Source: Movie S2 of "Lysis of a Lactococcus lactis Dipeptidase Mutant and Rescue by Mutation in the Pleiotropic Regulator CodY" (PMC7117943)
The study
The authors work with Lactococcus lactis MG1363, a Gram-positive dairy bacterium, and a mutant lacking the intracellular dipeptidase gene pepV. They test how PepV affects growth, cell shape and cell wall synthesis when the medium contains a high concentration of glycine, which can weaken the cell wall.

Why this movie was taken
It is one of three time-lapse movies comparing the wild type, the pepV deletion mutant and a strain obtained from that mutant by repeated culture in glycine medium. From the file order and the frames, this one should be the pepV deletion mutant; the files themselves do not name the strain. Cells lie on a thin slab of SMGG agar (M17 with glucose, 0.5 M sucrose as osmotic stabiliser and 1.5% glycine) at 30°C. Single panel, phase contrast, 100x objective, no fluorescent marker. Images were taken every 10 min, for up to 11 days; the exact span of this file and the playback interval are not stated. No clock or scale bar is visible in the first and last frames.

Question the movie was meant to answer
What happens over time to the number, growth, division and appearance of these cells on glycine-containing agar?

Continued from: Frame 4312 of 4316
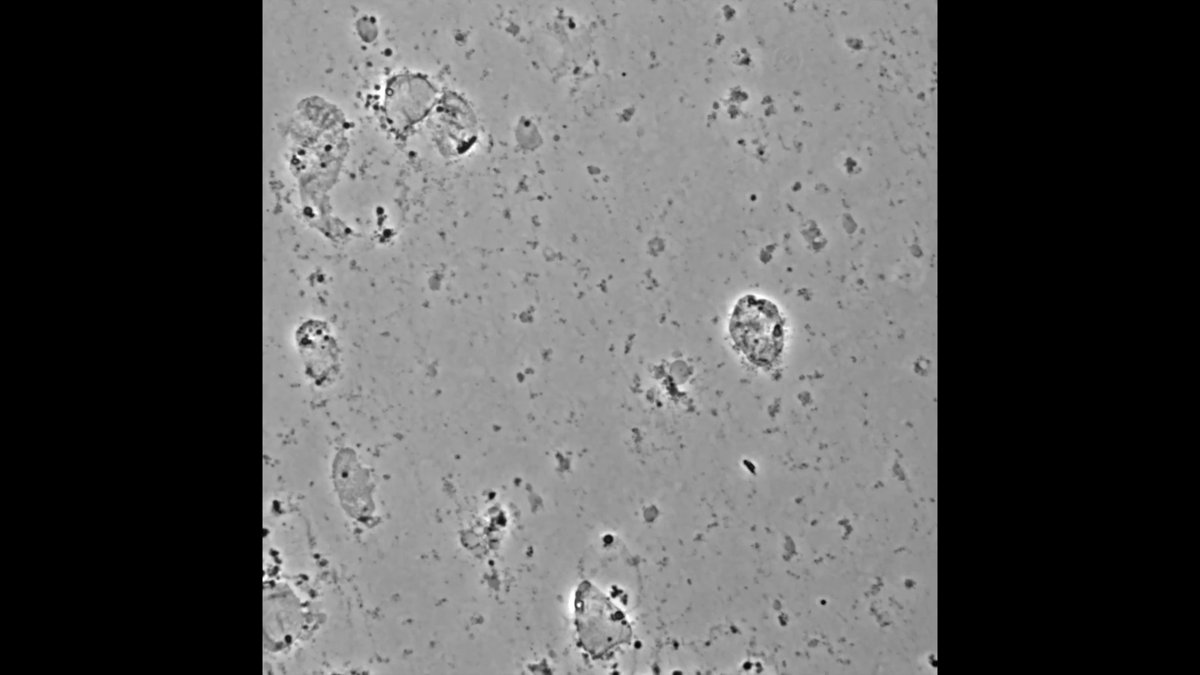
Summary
*L. lactis* builds peptidoglycan at midcell, and the crosslinked wall resists turgor. Glycine probably weakens new wall by replacing alanine in its precursors. Times below are nominal: both companion files advance one 10-min image per 2.5 movie frames, and the same rate here gives about 12 days in all, slightly more than the stated 11, so they may be up to 10% too long.

Intact ovoid cells, pairs and chains (frame 1) lengthened briefly, but most had faded to ghosts by frame 109 (about 7 h). A small minority bulged from their old outlines into spheres by frame 649 (about 1.8 days). Sucrose probably spared them immediate bursting. They enlarged without visible division (frame 1072, about 3 days), while some ruptured or possibly merged.

Survivors then lost density, and several became brighter than the medium (frame 1684, about 4.7 days). By frame 2170 (about 6 days) remaining sacs had burst or gone slack and darker, probably as their membranes failed. One folded envelope briefly brightened again (about frames 2209–2273) without growing. Otherwise remnants creased, deformed, tore or became granular, largely passively, as the agar and glass slipped past each other. No growth was visible through frame 4312.

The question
This movie answers the descriptive question clearly. After brief growth (dark-cell area rose by about a third by frame 41), cells failed to found sizeable microcolonies, and most lysed. A few swelled into large spheres (649–1072) that gained volume but never clearly divided, and some compartments were lost. Survivors then diluted, ruptured or went slack (1495–2170), leaving remnants without visible growth (2188–4312).

It only partly answers why. In the companion movies, cells fill the field within about 150 frames (about 10 h) in file 4, while in file 2 most cells change little for a day and a few found microcolonies of swollen, irregular cells. Neither shows this early mass lysis, which fits a strain difference, but the files name no strain and there is no no-glycine or complemented control. Lysis therefore cannot be assigned to glycine or missing PepV. Phase contrast shows neither residual wall nor viability, so dormancy remains possible.

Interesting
1. The spheres enlarge greatly without visible division (649–1207). Wall damage may uncouple growth from septation, as in L-form-like cells. I am confident of the enlargement, but less sure how much is synthesis rather than water uptake or flattening. Fluorescent D-amino acids, FtsZ-GFP and dry-mass imaging would separate these.

2. Some sacs become optically thinner than the medium before bursting or darkening (1684–2170), and single cells swing between pale and dense within an hour or two (1097–1121; 1769–1817). They may exclude sucrose while losing cytoplasm, leak and reseal, or contain a large vacuole-like compartment, as enlarged *Enterococcus faecalis* protoplasts do [PMC7264237]. The contrast change is clear; the mechanism is uncertain. Cytoplasmic GFP, a membrane dye and an impermeant external dye would show the compartments and when they leak.

3. Dark foci appear in swelling cells, and several outlast their envelopes (802–1828; some remain at 4312). They could be protein aggregates, condensed nucleoids or internal vesicles. I am fairly sure that some are discrete bodies, but not what they are. DNA, lipid and aggregate stains, with correlative electron microscopy, could identify them.

